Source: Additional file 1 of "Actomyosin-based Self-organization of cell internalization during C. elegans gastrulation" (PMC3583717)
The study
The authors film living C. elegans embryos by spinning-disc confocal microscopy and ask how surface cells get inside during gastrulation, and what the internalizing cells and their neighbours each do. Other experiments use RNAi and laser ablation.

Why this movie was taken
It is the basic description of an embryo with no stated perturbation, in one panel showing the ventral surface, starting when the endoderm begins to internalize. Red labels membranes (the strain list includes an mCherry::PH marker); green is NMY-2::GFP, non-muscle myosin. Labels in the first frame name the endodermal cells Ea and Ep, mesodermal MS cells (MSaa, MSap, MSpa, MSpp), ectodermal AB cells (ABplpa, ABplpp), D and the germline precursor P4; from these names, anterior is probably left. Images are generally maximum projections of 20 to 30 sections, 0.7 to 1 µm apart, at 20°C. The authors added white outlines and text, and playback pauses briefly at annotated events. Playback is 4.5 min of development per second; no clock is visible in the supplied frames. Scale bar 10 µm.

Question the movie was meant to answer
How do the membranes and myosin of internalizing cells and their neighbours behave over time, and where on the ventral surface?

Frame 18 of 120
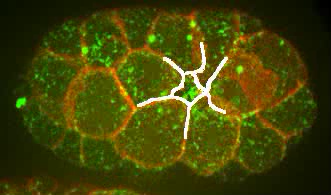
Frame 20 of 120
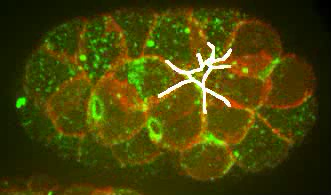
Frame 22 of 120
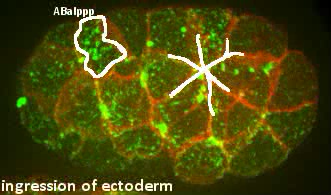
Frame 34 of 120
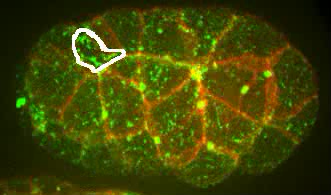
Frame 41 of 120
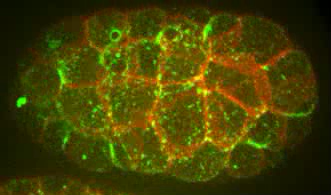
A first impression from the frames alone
A rosette assembles in steps up to seven cells, then resolves by neighbour exchange. The authors' outlines show an early hub, an open polygon, a split hub, a six-armed vertex and then seven numbered cells. NMY-2 is bright at the hub at frames 34-35, and the hub separates into shorter contacts by 41-48. A seven-cell vertex is topologically unstable, so its persistence after Ea and Ep have gone suggests junctional contractility has replaced apical contractility. Inference: rosettes may be a sealing module that also rearranges the covering cells.

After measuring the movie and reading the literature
Seven-cell seal over gut precursors opens into contacts
In one worm embryo, seven neighbours meet over the sunken gut precursors, the gap briefly reopens, and the meeting point then spreads into new contacts, chiefly between the germline precursor and one mesoderm cell, as the source paper already reports.

The tests that would decide the mechanism could not be run: single-plane imaging, tension, and assigning hub myosin to a cell. What follows comes from one rosette in one embryo.

As two gut precursors leave the surface of the worm embryo, neighbours close over them. The first reader saw a rosette build to seven cells and resolve by neighbour exchange, and proposed that junctional myosin had taken over.

The rosette and its resolution are real. It is not shown to assemble by adding cells: seven arms are already drawn at frame 14, six at 18-19 and seven again at 21-22, while the opening widens to about 11 square micrometres at 18 and closes by 22. Nor is a single seven-way point demonstrated. The drawings fork 3-4.5 micrometres from the hub, and undrawn membrane gives three to five detectable arms, though faint arms are missed.

Resolution is mainly a new contact between cells 1 and 5, MSapp and the germline precursor P4 by comparison with Figure 5A. It grows to about 5 micrometres in six of six segmentation settings. The three ring contacts that segment reliably survive in twelve of twelve frames. Strict exchange is therefore not shown. It is not excluded on the AB side, where a contact below one micrometre disappears after frame 34 in three of six settings.

Myosin at the hub is strong at 34-35, but nearly half its green pixels are saturated and membrane is doubled too. The new contact has the highest myosin per membrane at 34-38, no excess at 40-41 as it lengthens, and the highest again at 46. This mixed record supports neither a steady junctional motor nor simple decay. The paper still marks uncovered endoderm with bright myosin at the rosette centre and arrows PAR-6 there, so leftover endodermal myosin is a reasonable, unproven source.

Dividing neighbours accompany both reopening and resolution in the paper. In this movie the new contact appears before visible AB rings, so division as sole cause is untested and the order leans against it.

The larger inference, that a sealing module also rearranges covering cells, is already the authors' own: invariant resolution gives new contacts, notably between P4 and mesoderm. They also contrast this with cable-driven fly rosettes. The nearest other paper opened shows later cleft rosettes sealing and resolving. What is left is an unplotted time course, of low interest until repeated with unsaturated, single-plane myosin data.

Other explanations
1. Junctional contractility replaces apical contractility and drives rearrangement, about 15%. For: 1-5 has the highest green/red ratio of five contacts at 34-38 and again at 46. Against: no excess at 40-41 while it lengthens from 12-15 to 19-20 px; saturation at the hub; E still marked uncovered in Figure 5A. No tension measured.

2. Midbody or overlap in projection as main source of hub brightness, about 20%. For: round midbody-like spots about 30 px below; maximum projection. Against: irregular hub where several membranes converge.

3. Strict neighbour exchange, in which a touching pair separates, about 15%. For: in 3 of 6 settings a 3-5 px contact between cell 7 and cells 2 or 3 exists at 34 and is gone at 35. Against: under 1 micrometre, absent in the other 3 settings, and none of the three reliably segmented ring contacts is lost in 12 frames. The AB side is unsegmented and its cells divide; the paper says ABplpap leaves the rosette in some embryos, so loss of a partner there is possible.

4. Six-to-seven steps reflect how lines were merged by the annotator, about 70% for the step pattern, not the rosette.

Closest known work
PMC3583717 (opened, nearest): the source itself; same rosette, reopening, resolution and P4-mesoderm contact. Left over: the contact-length and contact-myosin time courses, from one embryo.
PMC10016700 (opened, passages): later C. elegans cleft rosettes seal and resolve with new contacts; alpha-catenin and SRGP-1 at the vertex. Same sealing plus rearrangement; different cells and proteins.
PMC12324399 (opened, passages): basal rosette-like contacts and neighbour changes around dividing organoid cells. Similar link to mitosis; different tissue and surface.
PMC4775222 (abstract only): fly vertices resolve by new interfaces elongating with contractions and sustaining greater tension. Similar growing contact; tension tested there, not here.
PMC11500814 (abstract only): tension-remodelling model of rosette formation and maintenance; theory.

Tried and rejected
Stepwise recruitment: arm ends do not rise steadily. Seven-fold vertex in undrawn frames: not found, detector misses faint arms. Steady loss of myosin from the 1-5 contact: rejected, the ratio dips at 41 and rises at 46. Green inside the drawn opening: raised, but red is raised too and outlines leak in. Watershed of cells 2-4 leaks, including a spurious (2|3)-7 contact at 48. Myosin line along the MSapp-AB border, 144-156 against 109-120 on MSapp-MSpap at 34-36: only a lead.

